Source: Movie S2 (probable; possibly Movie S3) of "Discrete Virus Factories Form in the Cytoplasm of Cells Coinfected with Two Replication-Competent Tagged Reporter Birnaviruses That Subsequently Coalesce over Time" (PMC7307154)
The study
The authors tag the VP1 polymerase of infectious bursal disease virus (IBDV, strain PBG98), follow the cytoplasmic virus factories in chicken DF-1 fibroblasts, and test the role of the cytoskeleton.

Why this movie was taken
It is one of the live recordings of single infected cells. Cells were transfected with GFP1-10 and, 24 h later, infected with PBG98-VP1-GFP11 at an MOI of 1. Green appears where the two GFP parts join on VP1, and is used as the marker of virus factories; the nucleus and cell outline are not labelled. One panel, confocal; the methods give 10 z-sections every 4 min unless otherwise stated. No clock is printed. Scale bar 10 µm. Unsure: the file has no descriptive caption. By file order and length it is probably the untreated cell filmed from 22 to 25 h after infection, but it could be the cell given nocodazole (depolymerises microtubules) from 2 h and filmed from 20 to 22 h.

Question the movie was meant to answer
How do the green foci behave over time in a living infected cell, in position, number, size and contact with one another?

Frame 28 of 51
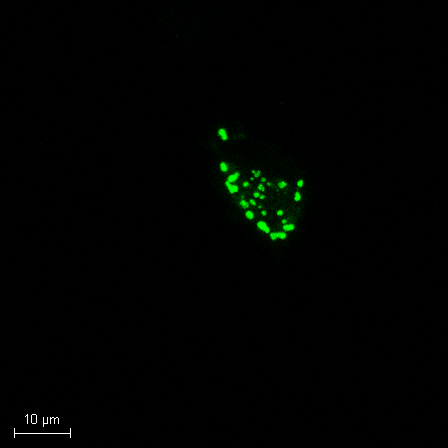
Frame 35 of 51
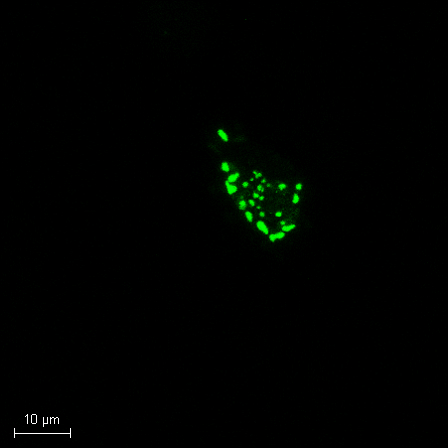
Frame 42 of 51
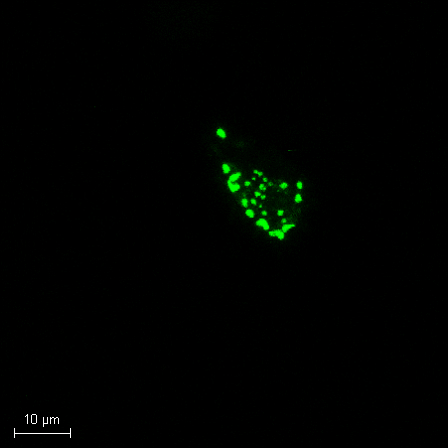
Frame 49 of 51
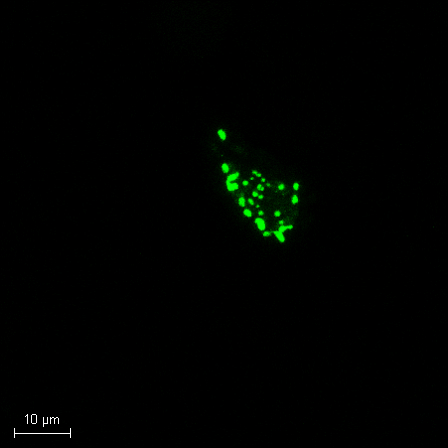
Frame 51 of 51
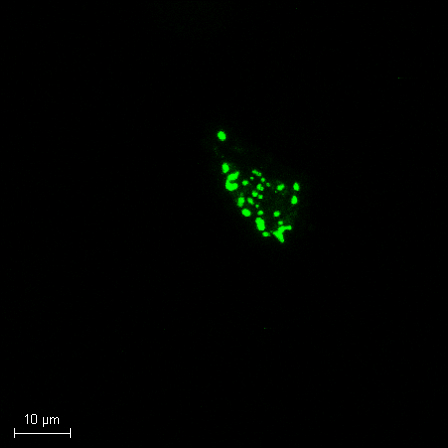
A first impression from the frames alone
A factory appears to exchange partners: one lobe pulls off while the other joins a neighbour. Seen: the two-lobed body bridges to the bar by about frame 38. Its waist thins from about frame 42, the small lobe moves away on a thin strand, and the large lobe swings into a rod joined to the bar as a Y with a thickening base. The two changes overlap in time. Established: fusion lowers surface energy in a simple liquid, while pinching off a lobe needs stretching, shear or pre-existing subunits. Inference: a single local deformation may drive both, or large factories may be loose assemblies whose lobes swap neighbours. Overlap in depth is not excluded, and neither event finishes.

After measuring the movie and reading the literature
A virus factory splits while touching its neighbour
In one infected chicken cell, a large virus factory sheds a small piece at one end after its other end has come into contact with a neighbouring factory; the paper already shows this single event and labels it as one fission and one fusion.

This is one event in one cell, already printed in the source paper. Whether the two factories really merge, and whether one force drives both changes, could not be tested: that needs the z-stacks, photoconversion and many events.

Late in infection, virus factories in this chicken fibroblast are large and crowded. At the lower tip, one begins as a compact body, lengthens into a two-lobed bar by about frame 34, and shortens again by frame 40.

The first reader's description is largely right. The gap to the neighbouring bar closes: the connecting level rises from 20-28 in sampled frames 1-17 to 144 at frame 36, 186 at frame 38 and 249 at frame 51, and the joint widens from 3.1 to 6.3 pixels. The neck to the small lobe then narrows from 5.7 pixels at frame 42 to below 1 by frame 47, with its connecting level falling from 216 to 71 by frame 51. The small lobe moves about 1.2 µm relative to nearby foci, after removing local drift. A blur model shows that the frame 38 bridge could hide a gap of 0.1-0.3 µm, and saturation can hide shallow waists. So contact is seen; merging is inferred.

Several measurements narrow the "exchange" reading. The bridge comes five to seven frames before the neck begins to thin. The body relaxes before it splits. The large lobe passes through a nearly round stage, so it may reshape and not swing. No transfer of material could be judged.

I favour a soft factory deformed by its crowded surroundings (about 0.55), with a single deformation behind both changes less likely (about 0.3). Fast recovery after bleaching and dissolution by hexanediol in the same tagged virus support softness, but at 16 h. Two independent events, pre-existing subunits, or overlap in depth remain open.

A clear repeat is seen in none of the three other movies; my detector missed events the paper counts in the drug-treated cells, so this is weak evidence. A rod in the cytochalasin D cell looks similar, but its contact exists from the first frames.

Figure 5B follows this exact corner, with white arrows for the fusion and orange arrows for the fission. The Results describe a smaller focus splitting from a larger one, the movie legend fits, and a later review repeats that these factories undergo fission and fusion. Figures 2, 4, 6, 7 and 8 do not show this event. What remains is the measured order of the two changes in one event: confirmed, but not new.

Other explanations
(1) Two independent events in a crowded corner (contact, then a later split). For: 5-7 frame lag, and the paper counts five fusions in this cell, four transient, so contacts are common. Against: same body, and joint thickening overlaps neck loss. About 0.5 on the separate question of coupling.
(2) Loose assembly of pre-existing subunits that swap neighbours. For: lobes visible before the split (waist 4.3 px at frame 31), pieces do not round up. Against: waist recovers to 6.9 px at frame 40, none resolved at frame 1 (saturation could hide it), published fast recovery after bleaching. About 0.2.
(3) Overlap in depth or tilt. For: single displayed view; blur model allows a hidden gap of 0.1-0.3 µm at saddle 186; C changes shape in a way a tilt could mimic. Against: joint rises to 249 and neck fails progressively over about 5 frames. About 0.2 for joining that is only apparent.
(4) Drift, bleaching or display artefact as the whole cause: below 0.03, although drift accounts for about 3 of B's 10 px.
(5) Material drawn from B into C+D: B's summed signal shows no steady decline (4,266-5,743 in frames 42-51). The B+C+D total rises from 29,870 (38) to 33,090-35,117 (49-51), while saturation also rises, so transfer cannot be judged. About 0.05.

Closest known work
Nearest: PMC7307154 (source, opened), same event, same frames, annotated as fusion plus fission. Left as new: only the measured order and timing, and an untested suggestion of coupling.
PMC10218678 (opened): review stating that IBDV factories undergo fission and fusion, without coupling in the passages read.
PMC8941928 (opened): same tagged virus; bleaching recovery and hexanediol fit a liquid state at 16 h; no partner exchange in the passages read.
PMC6466366 and PMC11125917, opened by word search: reovirus and rotavirus factories move and coalesce with microtubules; no coupled fission and fusion in the passages returned.
PMC3479128: word search gave no match; known only from title and abstract as rotavirus viroplasm fusion.

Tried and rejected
Watershed masses before separation: B jumps between 2,143 and 15,810 in frames 4-40 and C+D fails at frame 51. Automated merge/split counts: threshold dependent (main movie 3/5, 1/2, 1/2) and insensitive in the cytochalasin D movie. B joining A: the A-B saddle reaches 107 at frame 21, falls to 36 at 39, reaches 125 at 50 and 95 at 51; a near approach, not counted as an event. My earlier raw 1.7 µm movement and steady rotation of C: narrowed after a check. No statistical test of coincidence: only one event.

